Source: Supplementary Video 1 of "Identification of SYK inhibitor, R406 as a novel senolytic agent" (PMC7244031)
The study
The authors screen kinase inhibitors on cultured human dermal fibroblasts (HDFs) made senescent by repeated division, and compare the responses of senescent and non-senescent cells. One compound studied is R406, a Syk kinase inhibitor; ABT263, a Bcl-2 family inhibitor, is used for comparison.

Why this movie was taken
To follow cell shape over time during drug treatment. It is a single panel of unlabelled cells in greyscale transmitted light (phase-contrast appearance), with no fluorescent marker, filmed with a 10x objective at 37°C and 5% CO2, one image every 20 min. The printed clock runs from 0000 to 1:23, most likely days:hours (about 47 h); the methods say about 1.5 days. Scale bar 100 µm. The frames carry no treatment label: the cells are probably senescent HDFs given R406, but the paper cites this video for both drugs, so the treatment, dose and exact time of drug addition are unsure.

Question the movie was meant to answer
Does the appearance of the cells change over time during treatment, and if so how and when?

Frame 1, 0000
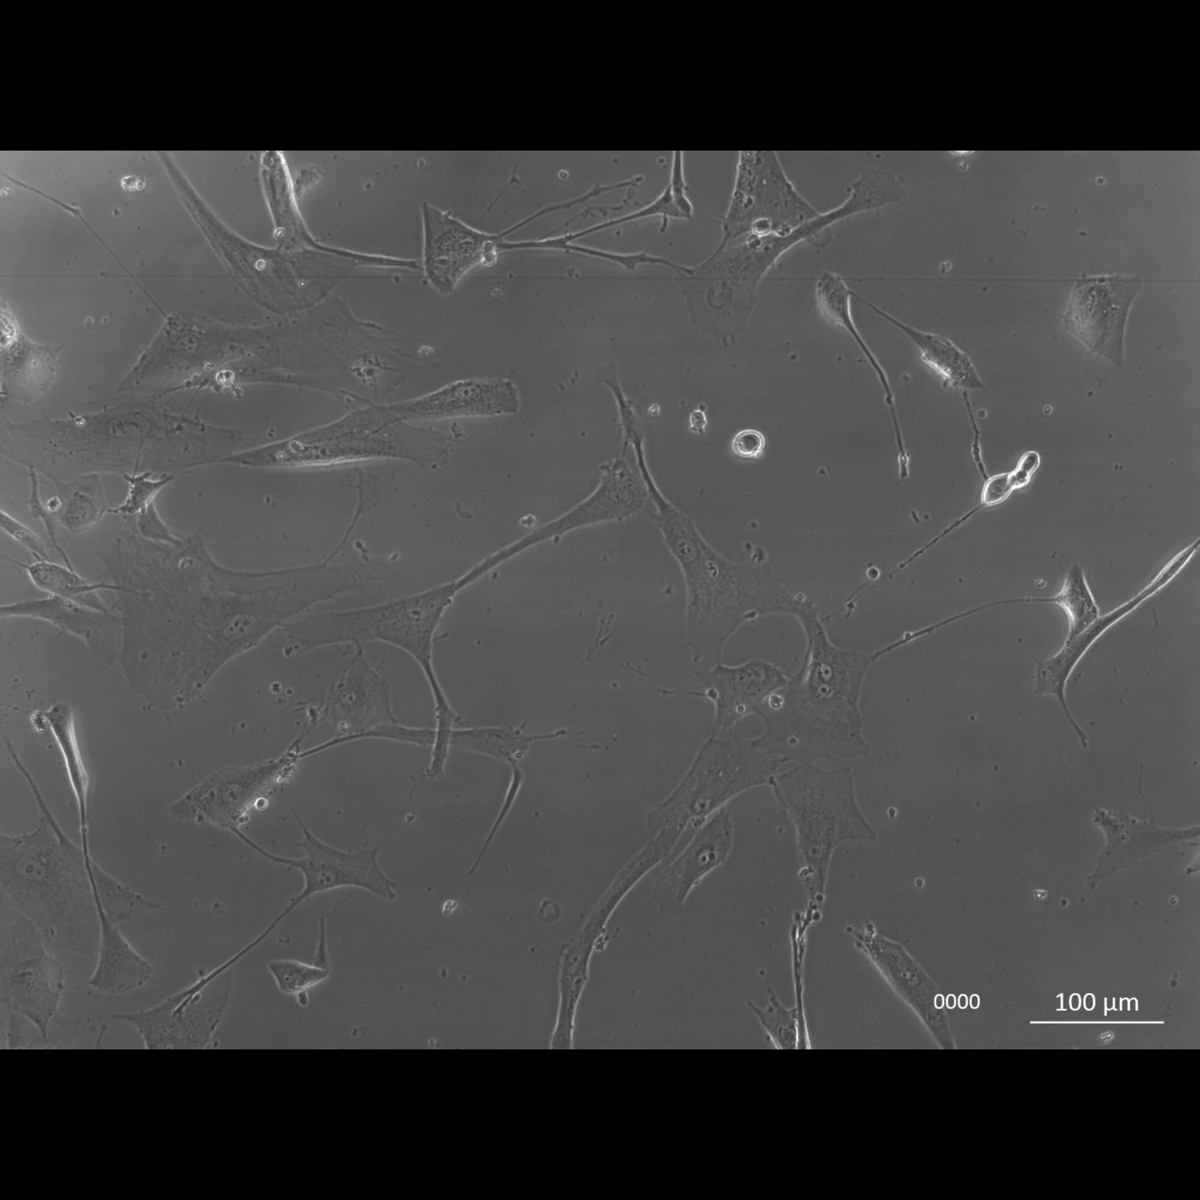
These human dermal fibroblasts are anchorage-dependent cells. Integrin adhesions grip the dish, actin stress fibres pull against them, and the resulting signals, through kinases such as FAK and Src, support both spreading and survival. After many divisions fibroblasts leave the cell cycle for good, stay metabolically active, typically become large and flat, and often resist apoptosis by leaning on Bcl-2 family proteins. ABT263 blocks those proteins directly, whereas R406 inhibits Syk and, in other work, additional kinases. The movie asks whether treated cells lose their shape, and whether that leads to death.

At clock 0000 most cells are attached and spread. Several fit a senescent form: one flat cell beside the cell-free gap spans roughly 200 µm, so thin that its edge barely shows, with faint fibres probably marking actin bundles and a nucleus with distinct nucleoli. The population is sparse and mixed, though. Other cells are slender, with narrow processes that could be migratory tails or early retraction, and one compact, refractile, lobed cell trails a beaded thread, suggesting detachment or dying. Because the time of drug addition is unsure, this may not be an untreated baseline, and shape alone cannot prove senescence.

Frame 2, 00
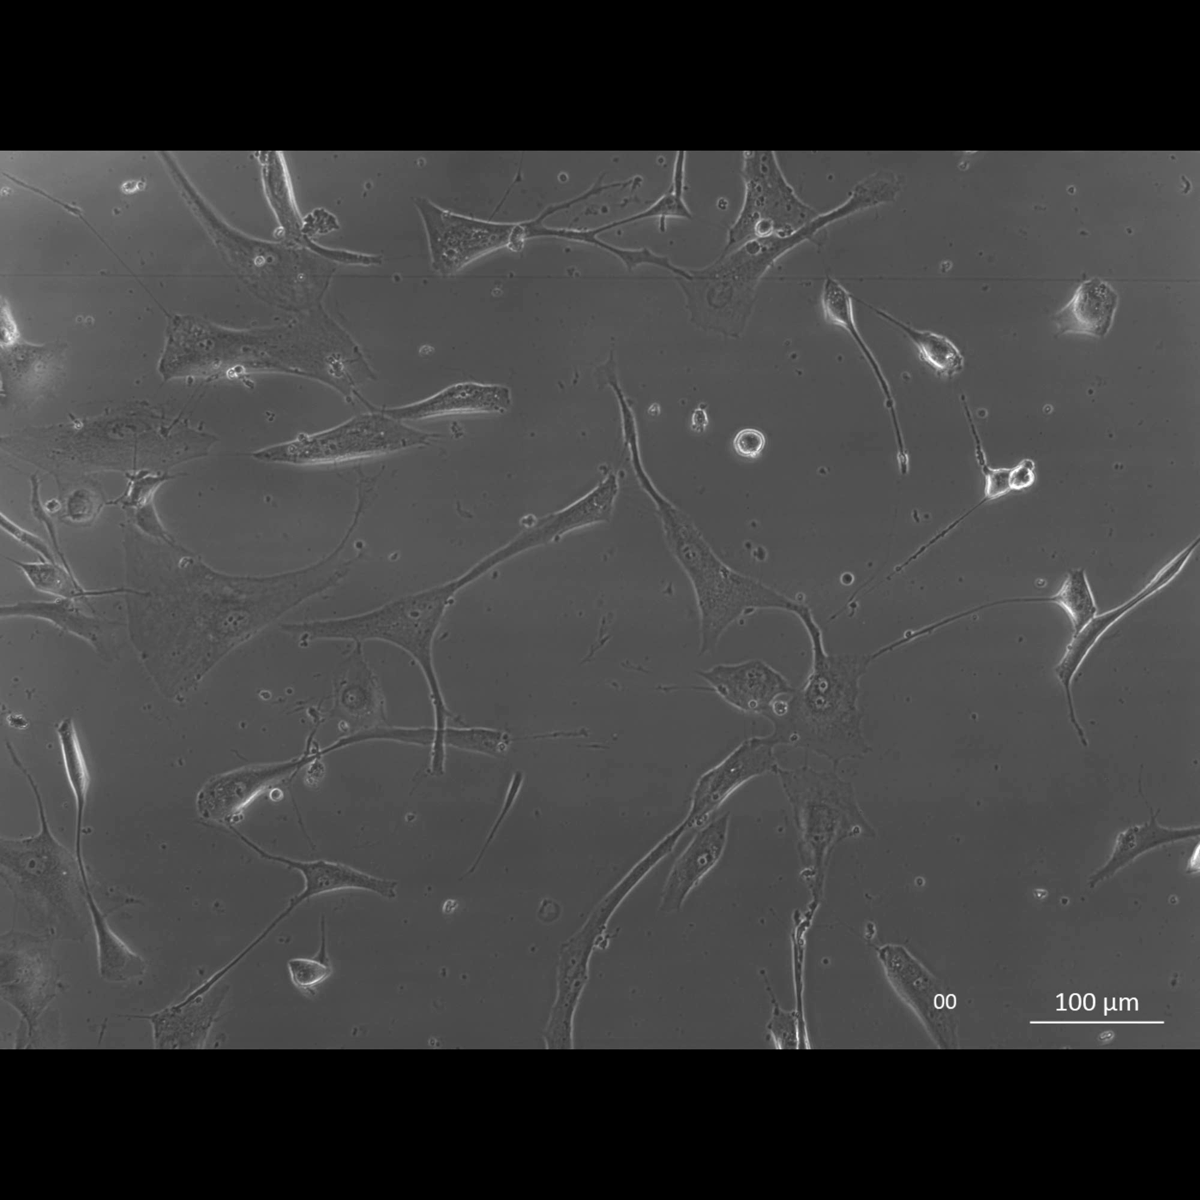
Many of the fibroblasts are pulling in their thin margins while keeping some anchorage, as expected when contractile actomyosin outweighs adhesion and protrusion. The isolated flat cell draws its sheet into a compact, thicker body, its phase halo brightening. The neighbouring spindle cell loses its pointed end and bunches into a blunt, ruffled or blebbing edge. Broad cells across the sparse field also narrow, and a forked cell leaves behind one branch as a separate sliver, so its contacts there probably held while the connecting cytoplasm gave way.

The response is uneven: the large flat cell by the cell-free gap trims its edges but stays spread, its nucleus still distinct. The lobed cell changes shape yet remains tethered by a thread, so it is not fully detached.

Weakened FAK/Src signalling or raised Rho-driven contraction could explain this, as could medium change or cooling at drug addition. All of it happens within one 20-minute interval, fast enough for contraction and adhesion release without new gene expression. Retraction alone does not show death.

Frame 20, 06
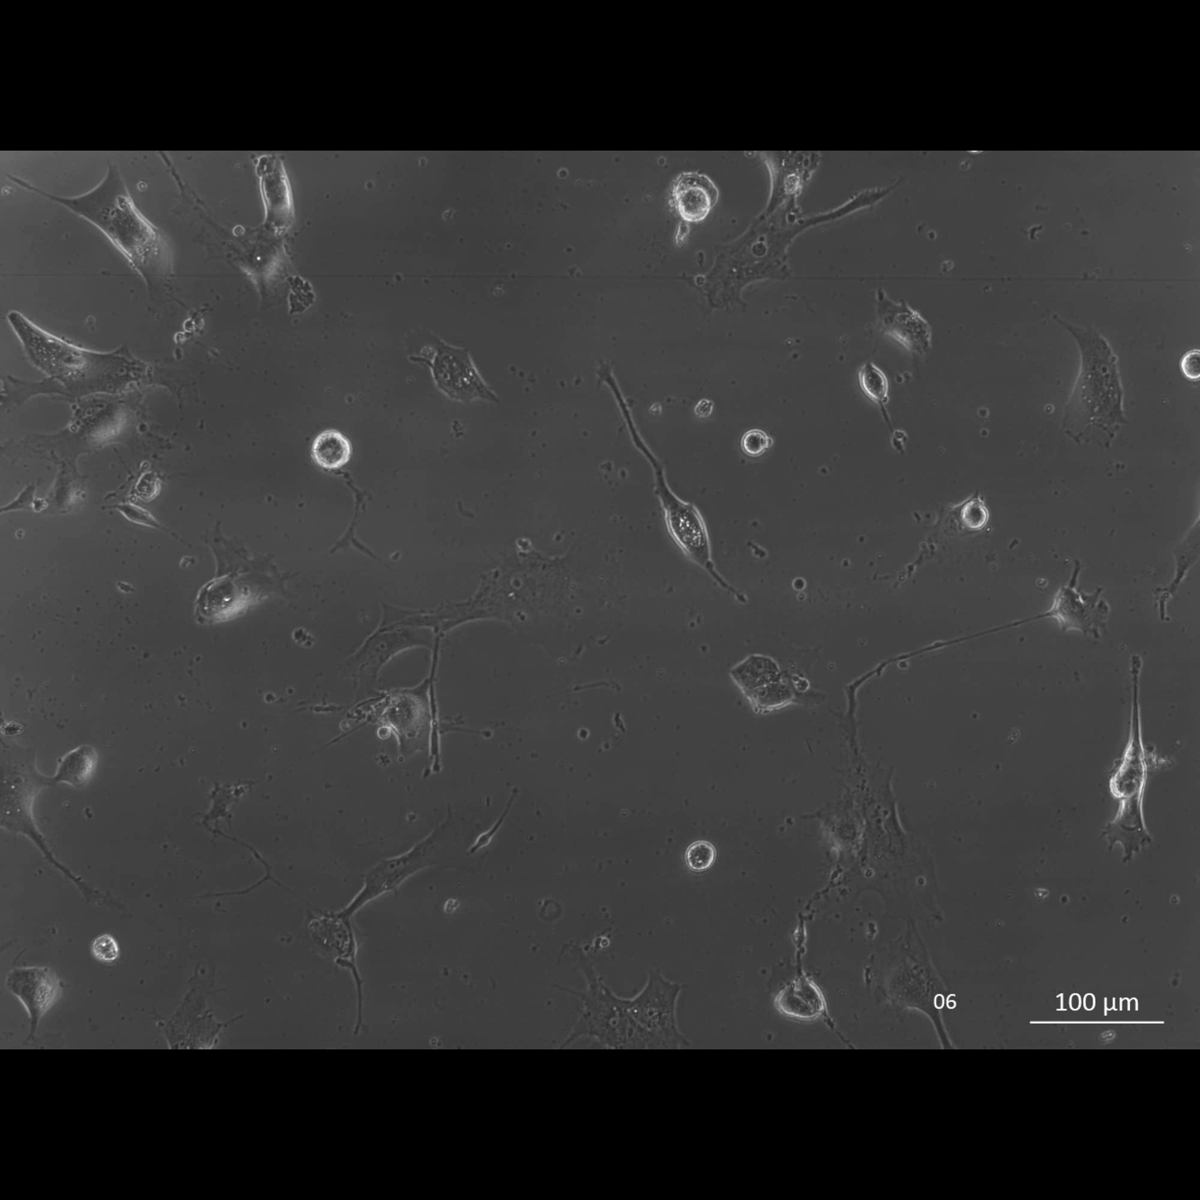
The fibroblasts first collapse quickly, then partly recover one by one. Within about two hours, the large flat cell by the cell-free gap, earlier the holdout, contracts into a thick body trailing threads. Two nearby spindle cells become refractile balls. Losing adhesion while actomyosin still pulls would produce this pattern, with the threads marking the last firm contacts.

Rounding is not a commitment to death. One former spindle cell stays round beside its stranded branch, but the other flattens again around clock 05 with a ragged, ruffled margin. The compact cell at the upper right also re-spreads into a thin sheet by 06, and the tethered lobed cell puts out a thin skirt, weakening my earlier suggestion that it was dying. Such spreading needs living cells with working integrins and actin assembly.

Contraction also draws linked neighbours together. Near the top, two cells round at about 01 and by 03 share one elongated body, which rounds again later. Near the centre, two cells joined by threads meet at about 04 and by 06 form one compact patch, its halves still divided by a clear boundary. Cells may be adapting to kinase inhibition or recovering from handling or cooling; this field alone cannot separate these.

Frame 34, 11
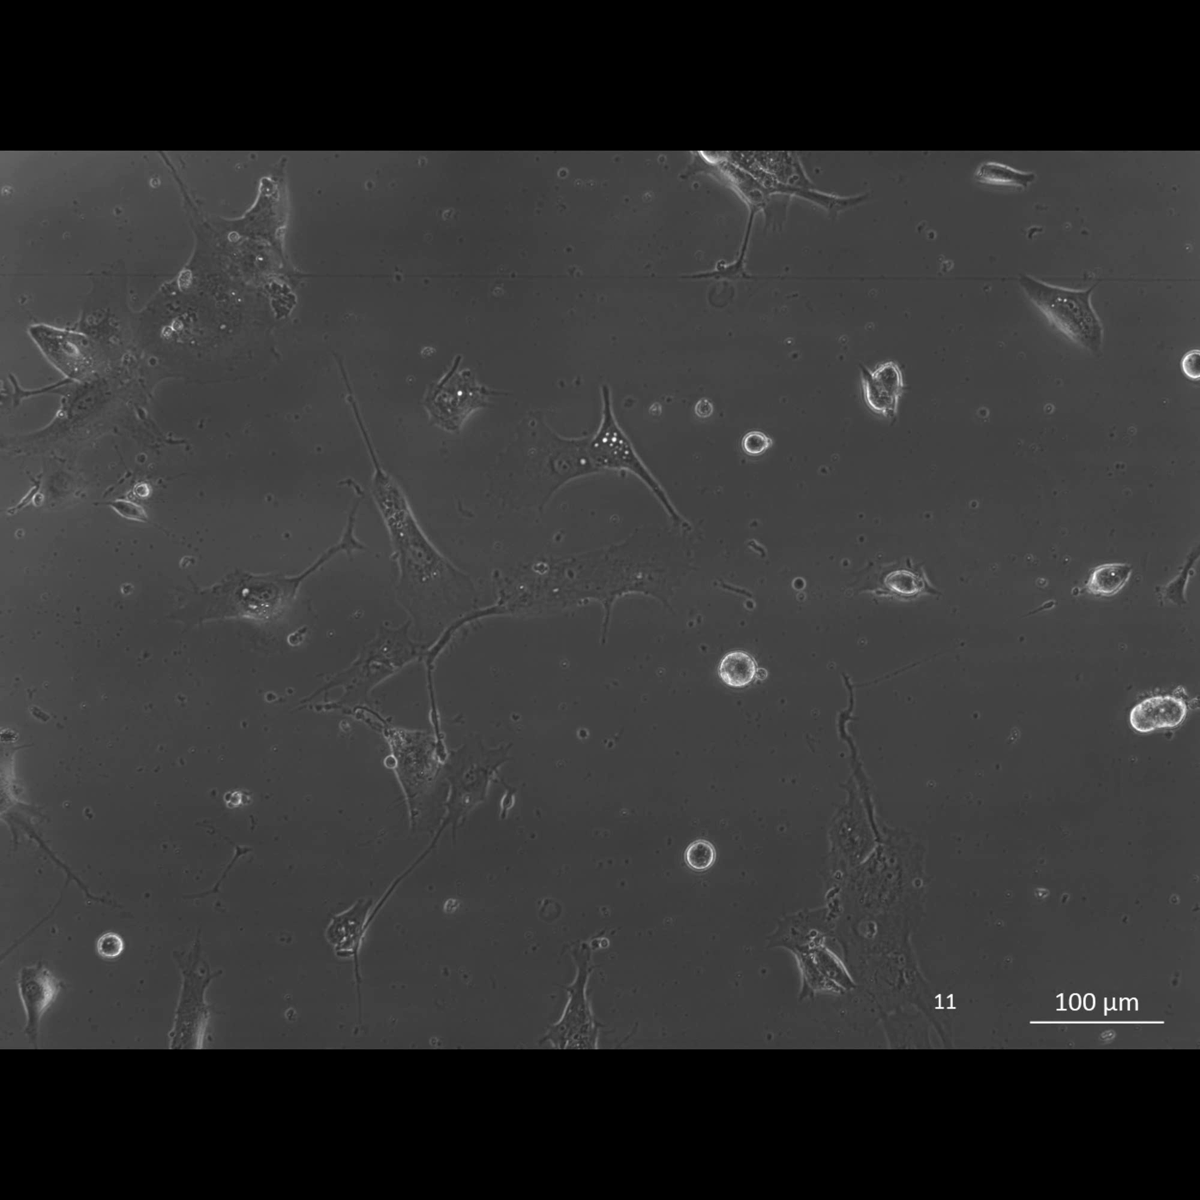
The population is now splitting: some fibroblasts rebuild adhesions and spread while others newly lose them, so this is not one collapse followed by one recovery. The round cell beside its stranded branch flattens at about clock 07–08 and is a long, thin cell by 11, showing that hours of rounding can be survived. Neighbouring cells to its left also thin out into broad sheets.

At about the same time, the spindle cell at the right contracts into a bright, knobbly body. The two-celled patch near the centre puts out a last thin skirt, loses the visible boundary between its halves and contracts into a single refractile ball between 08 and 09. The two cells may have fused, stacked or become one inside the other; phase contrast cannot tell. Neither rounded body re-spreads by clock 11, which does not prove death. The long tether between two cells snaps, probably under actomyosin tension; one cell reels in its stump and later compacts.

Such late rounding weakens cooling or handling as the sole cause, favouring continuing adhesion–contraction imbalance. One re-spreading cell gains refractile vesicles, possibly lipid droplets or vacuoles.

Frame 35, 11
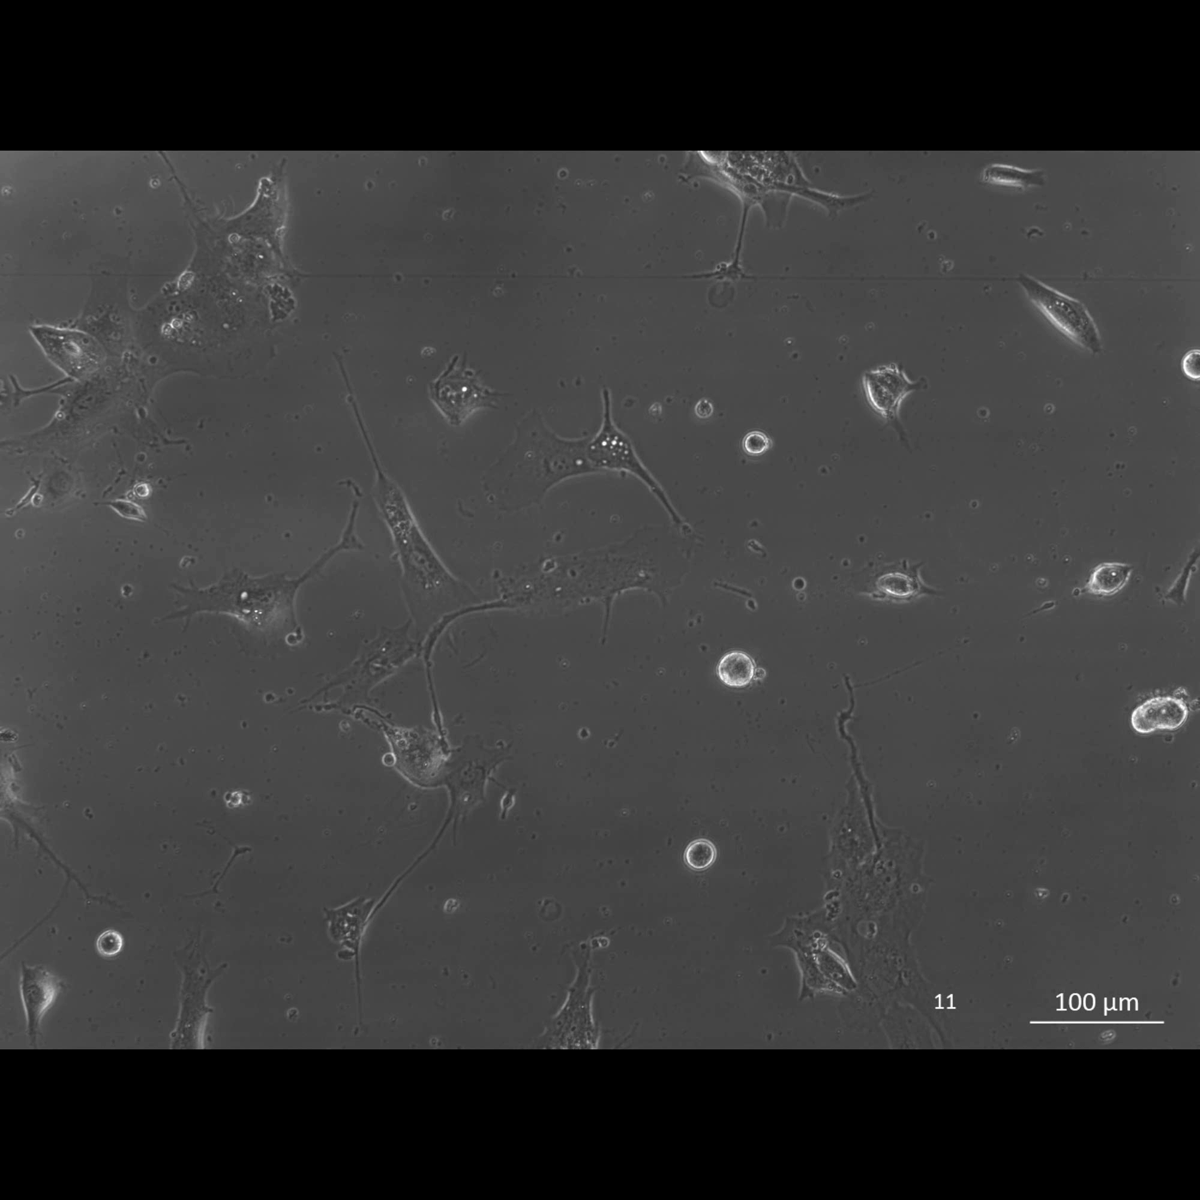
Within the same clock hour, the living fibroblasts keep remodelling their adhesions in opposite directions, while the rounded ones stay as they were. The compact cell at the upper right loosens its folded body and sends a thin process downward and a short one sideways, a sign that it can still assemble actin and grip the dish. The vesicle-bearing cell near the centre broadens its thin sheet, so those vesicles have not stopped it spreading.

Others retract: the branched cell to the left of centre loses part of its thin margin, leaving pointed spikes, probably where adhesions held while the membrane between them withdrew. In the chain below it, one cell pulls in its tapered lower end and becomes blunt and thicker-edged. The triangular cell at the upper right narrows into a spindle, which could equally be ordinary migration.

The central ball and the knobbly cell show no recovery, but a single 20-minute interval is too short to call them dead.

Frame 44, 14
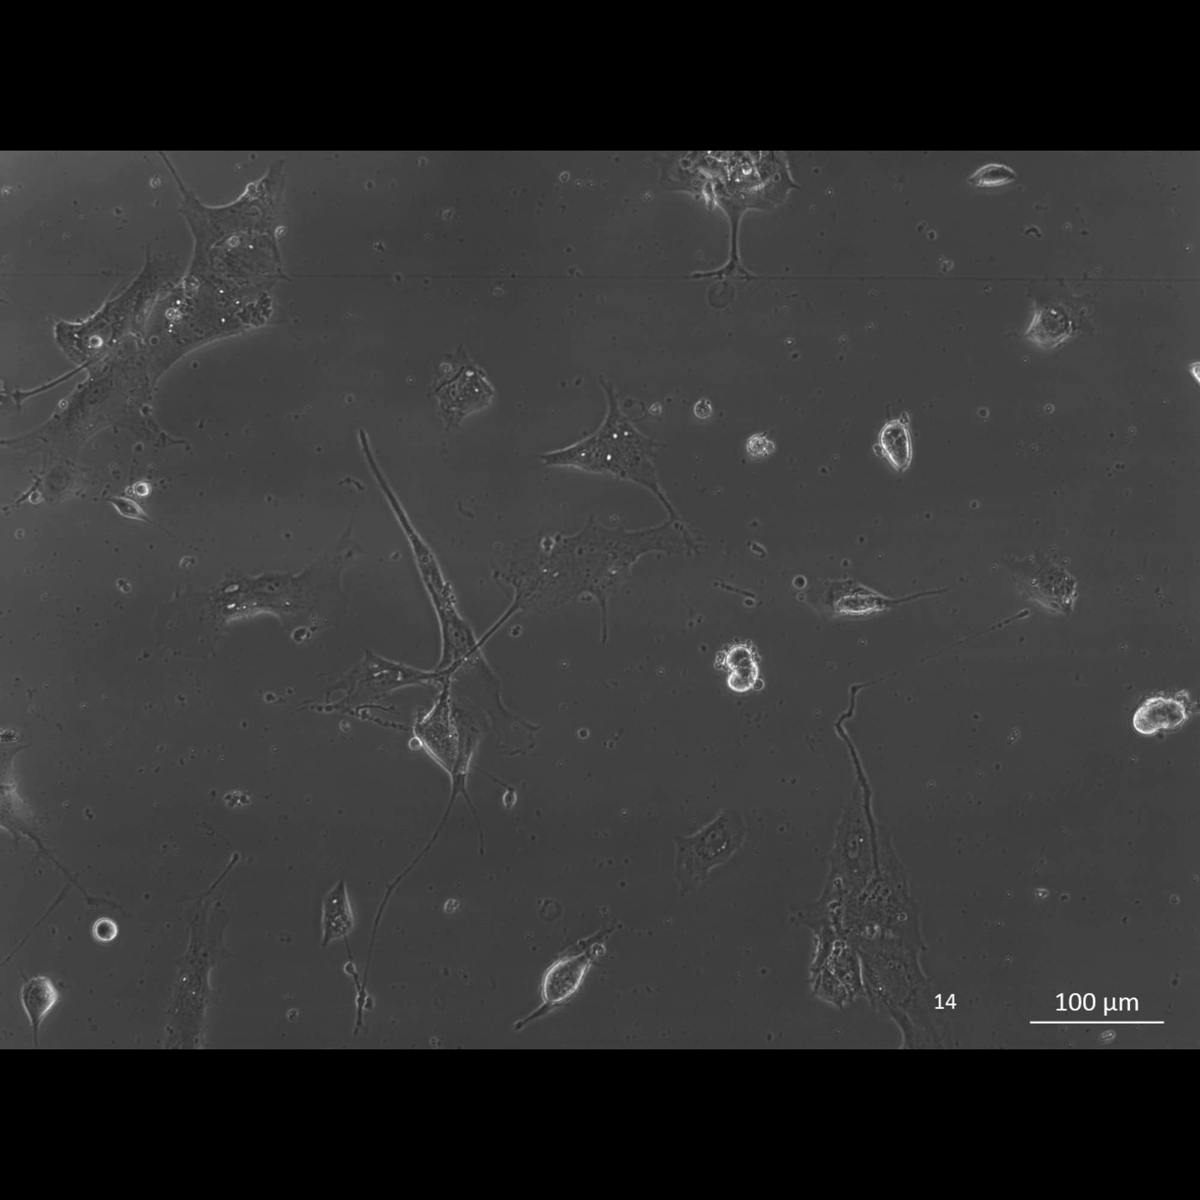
The fibroblasts' fates are separating: several rounded cells regain their grip while others begin to look like dying cells. The round cell below the central ball flattens into a thin sheet at about clock 12, and the compact cell at the right spreads after clock 12, so both still had integrins and actin machinery ready to use. The upper-right spindle broadens, contracts, then becomes ragged again, and its compact neighbour extends a foot, moves toward it and draws up into an oval. For these cells, rounding looks like a reversible swing in the adhesion–contraction balance.

A smaller round body near the central ball, refractile since the start, erupts in blebs all round its surface at about 13, within one 20-minute interval, and stays a dull, bubbly cluster. Apoptotic blebbing is the likely cause, though a caspase or permeability marker would be needed to confirm it.

The central ball splits into two blebbed lobes at 14. Because two cells joined to make it, the lobes probably mark those two cells rather than a division. Its blebs fit either apoptosis or a strongly contracting, living cortex. The knobbly cell remains rounded, its fate unresolved.

